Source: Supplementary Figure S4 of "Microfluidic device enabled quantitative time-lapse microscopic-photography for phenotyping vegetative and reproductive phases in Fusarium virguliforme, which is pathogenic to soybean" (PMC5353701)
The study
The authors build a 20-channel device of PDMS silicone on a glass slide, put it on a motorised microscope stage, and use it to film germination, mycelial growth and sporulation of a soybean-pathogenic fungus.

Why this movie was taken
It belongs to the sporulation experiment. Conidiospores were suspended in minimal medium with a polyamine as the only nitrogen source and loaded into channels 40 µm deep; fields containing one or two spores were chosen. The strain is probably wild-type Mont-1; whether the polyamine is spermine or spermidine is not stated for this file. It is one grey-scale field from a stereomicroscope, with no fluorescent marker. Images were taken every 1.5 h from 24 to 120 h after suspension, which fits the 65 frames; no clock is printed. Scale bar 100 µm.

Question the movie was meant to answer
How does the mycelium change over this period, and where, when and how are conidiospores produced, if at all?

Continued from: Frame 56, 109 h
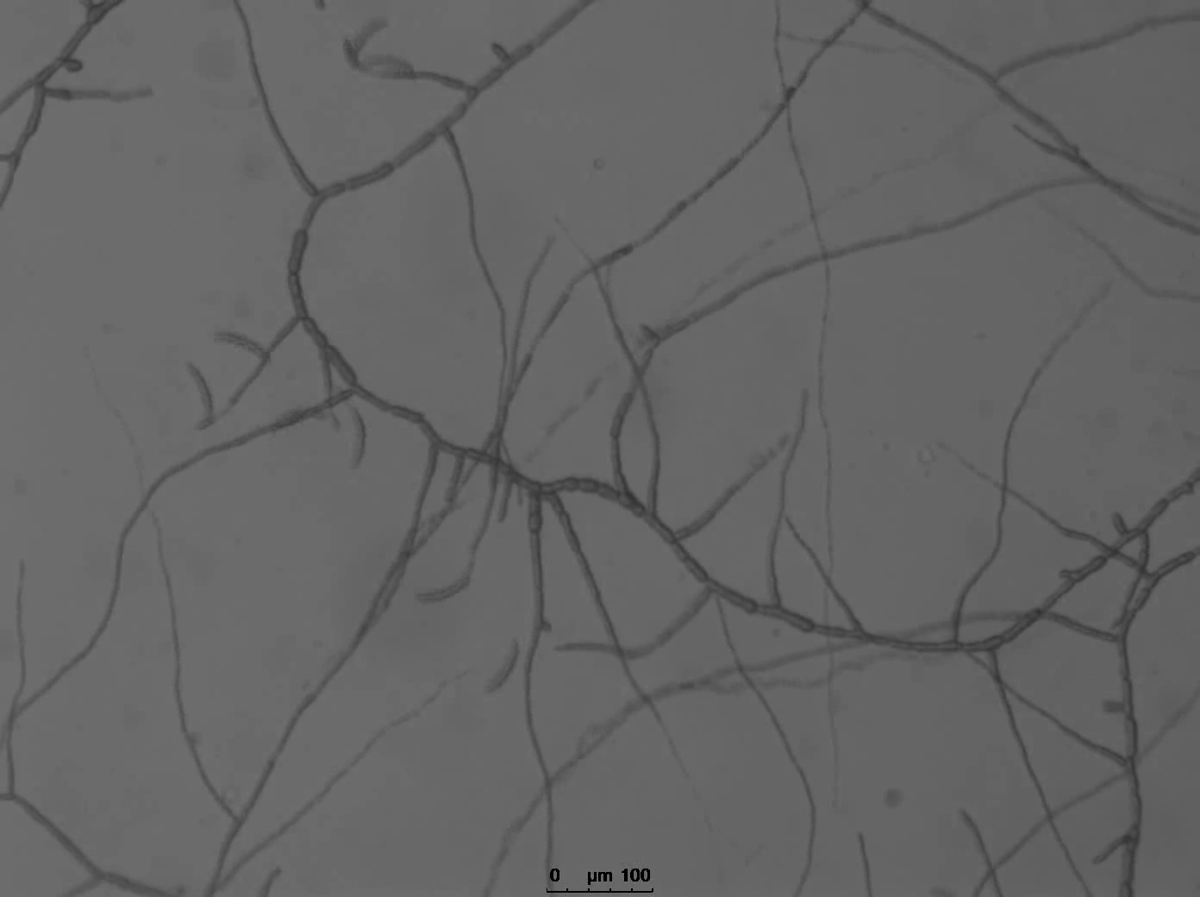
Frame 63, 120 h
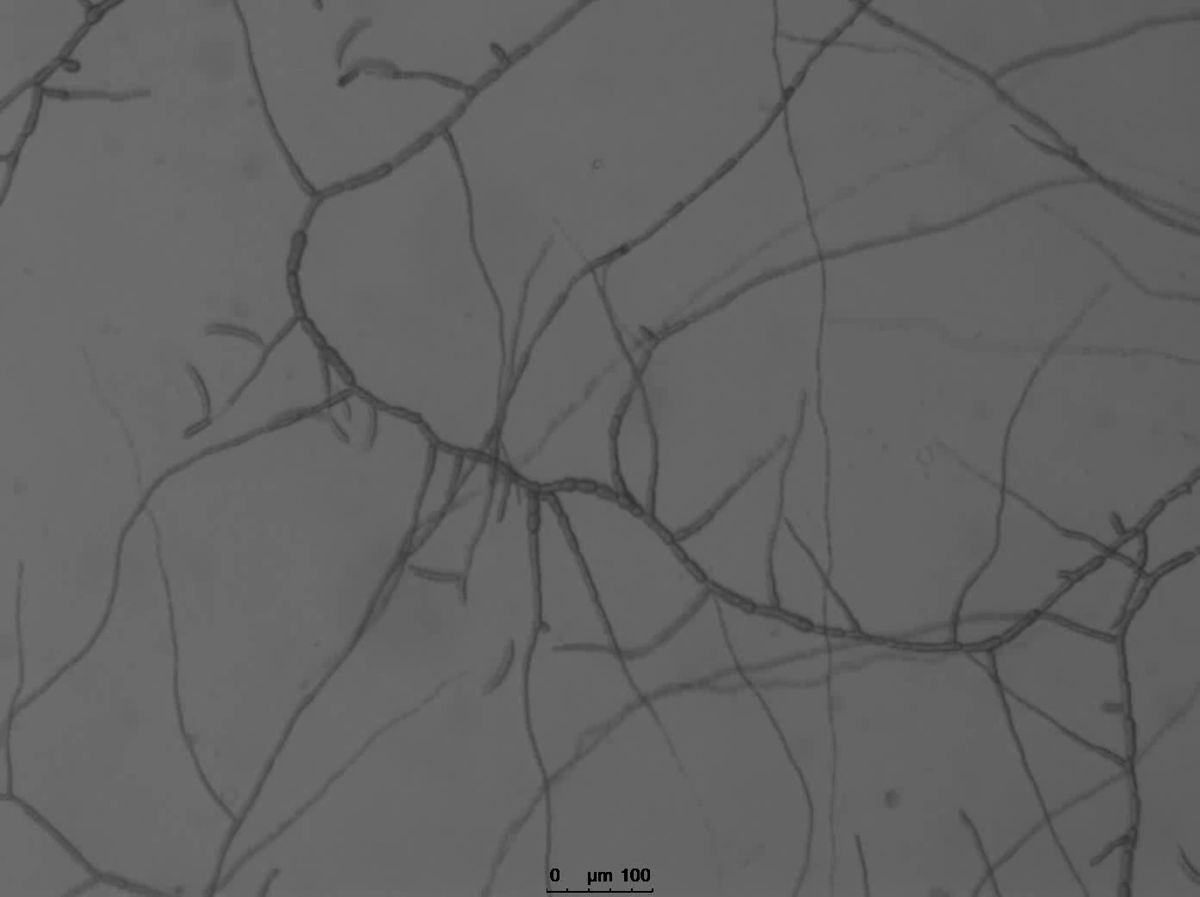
The conidiophores are carrying another round of spore making forward, and each appears to build the next spore beside the last. Below the parent spore, the same tip has pushed out a new stub since about 111–112 h, now some 25 µm long, while its second conidium stays sideways against it. In other *Fusarium* species, successive small conidia from one phialide can stay together as false heads (PMC3448628), so lingering here is not surprising. The branch below the upper-left bend has lengthened its short, dark body to about 30 µm, probably its third conidium. The two tips beside the bend and the upper branch have similar young bodies, so sporulation is repeated but confined to a few slender side branches and one former peg.

Vegetative growth also persists: a thin hypha entered from the right after about 109 h, advanced at roughly 35 µm/h, and met the long vertical hypha at 120 h, where fusion is possible but unproven. The vertical hypha left the lower margin and darkened.

The pegs left of the spore remain barren, and free conidia still show no germ tubes, whether from dormancy, inhibition or lack of nutrients.

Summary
A germinated *Fusarium virguliforme* conidiospore builds a mycelium by tip growth and branching, then adds spore production without giving up growth. At 24 h two hyphae lead from the spore. Branching fills in the colony until about 41 h, with one branch extending at 40–60 µm/h, so polyamine nitrogen, perhaps with spore reserves, supports growth. By 47 h most tips have stopped although space remains, while older hyphae darken and look segmented, perhaps through septation, vacuoles or storage. A few tips creep on to 60 h. From about 58 h a hypha from outside the field runs through at about 45–60 µm/h, passing resting tips and branching, and others follow later. From about 63 h a few slender side branches thicken at their tips into curved conidia, which come loose from about 75 h. The same tips finish second spores between about 97 and 108 h and have begun what are probably third ones by 120 h. Local tip state, rather than uniform exhaustion of the medium, probably decides which tips grow, rest or sporulate, though supply from outside the field may also differ between tips.

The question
The movie answers this clearly for timing and place, and partly for mechanism. The mycelium branches, largely pauses, then resumes patchy growth (24, 47, 72 h). The first conidium forms on the upper branch from about 63 h and comes away at 75–78 h; others follow below the upper-left bend from about 69 h, below the parent spore from about 74 h, and on a short peg beside the bend from about 80 h. Each forms as a tapered swelling, reaches roughly 45–55 µm in half a day to a day and loosens, and another body follows at the same tip (97, 109, 120 h). This fits phialides, but their openings and the separating septa are not resolved. About eight bodies come loose from five tips, though drifting and overlap make the count approximate, and one field without another nitrogen source cannot show that polyamine triggers sporulation.

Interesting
1. A short peg beside the upper-left bend rests from about 35 to 75 h, then extends and makes conidia, whereas similar pegs left of the spore stay barren. Length and age alone therefore do not fix tip fate; nuclear supply or local signals may. The contrast is clear but rests on few pegs. Tagged nuclei and a conidiation-gene reporter, such as *abaA*, needed for conidium production in *F. graminearum* (PMC3769392), could test it.

2. Thin hyphae advance quickly beside resting tips and sporulating branches; one runs alongside a resting branch and past the spore without stopping. They may be fed from outside the field, or side contacts may fuse and share nutrients, as fusion does for conidiation in *Colletotrichum* (PMC9231406). I am confident of the coexistence, but not of fusion. Mixing strains with two fluorescent cytoplasmic markers, or photobleaching across contacts, would show whether cytoplasm is shared; fusion mutants would test its role.

3. Free conidia show no germ tubes, including ones freed near 75–83 h and probably still present at 120 h, although the parent germinated within 24 h. Self-inhibition, dormancy or nutrient depletion could explain this. The absence is fairly certain at this resolution, the cause unknown. Flushing channels with fresh or spent medium, with a viability stain, would separate these.

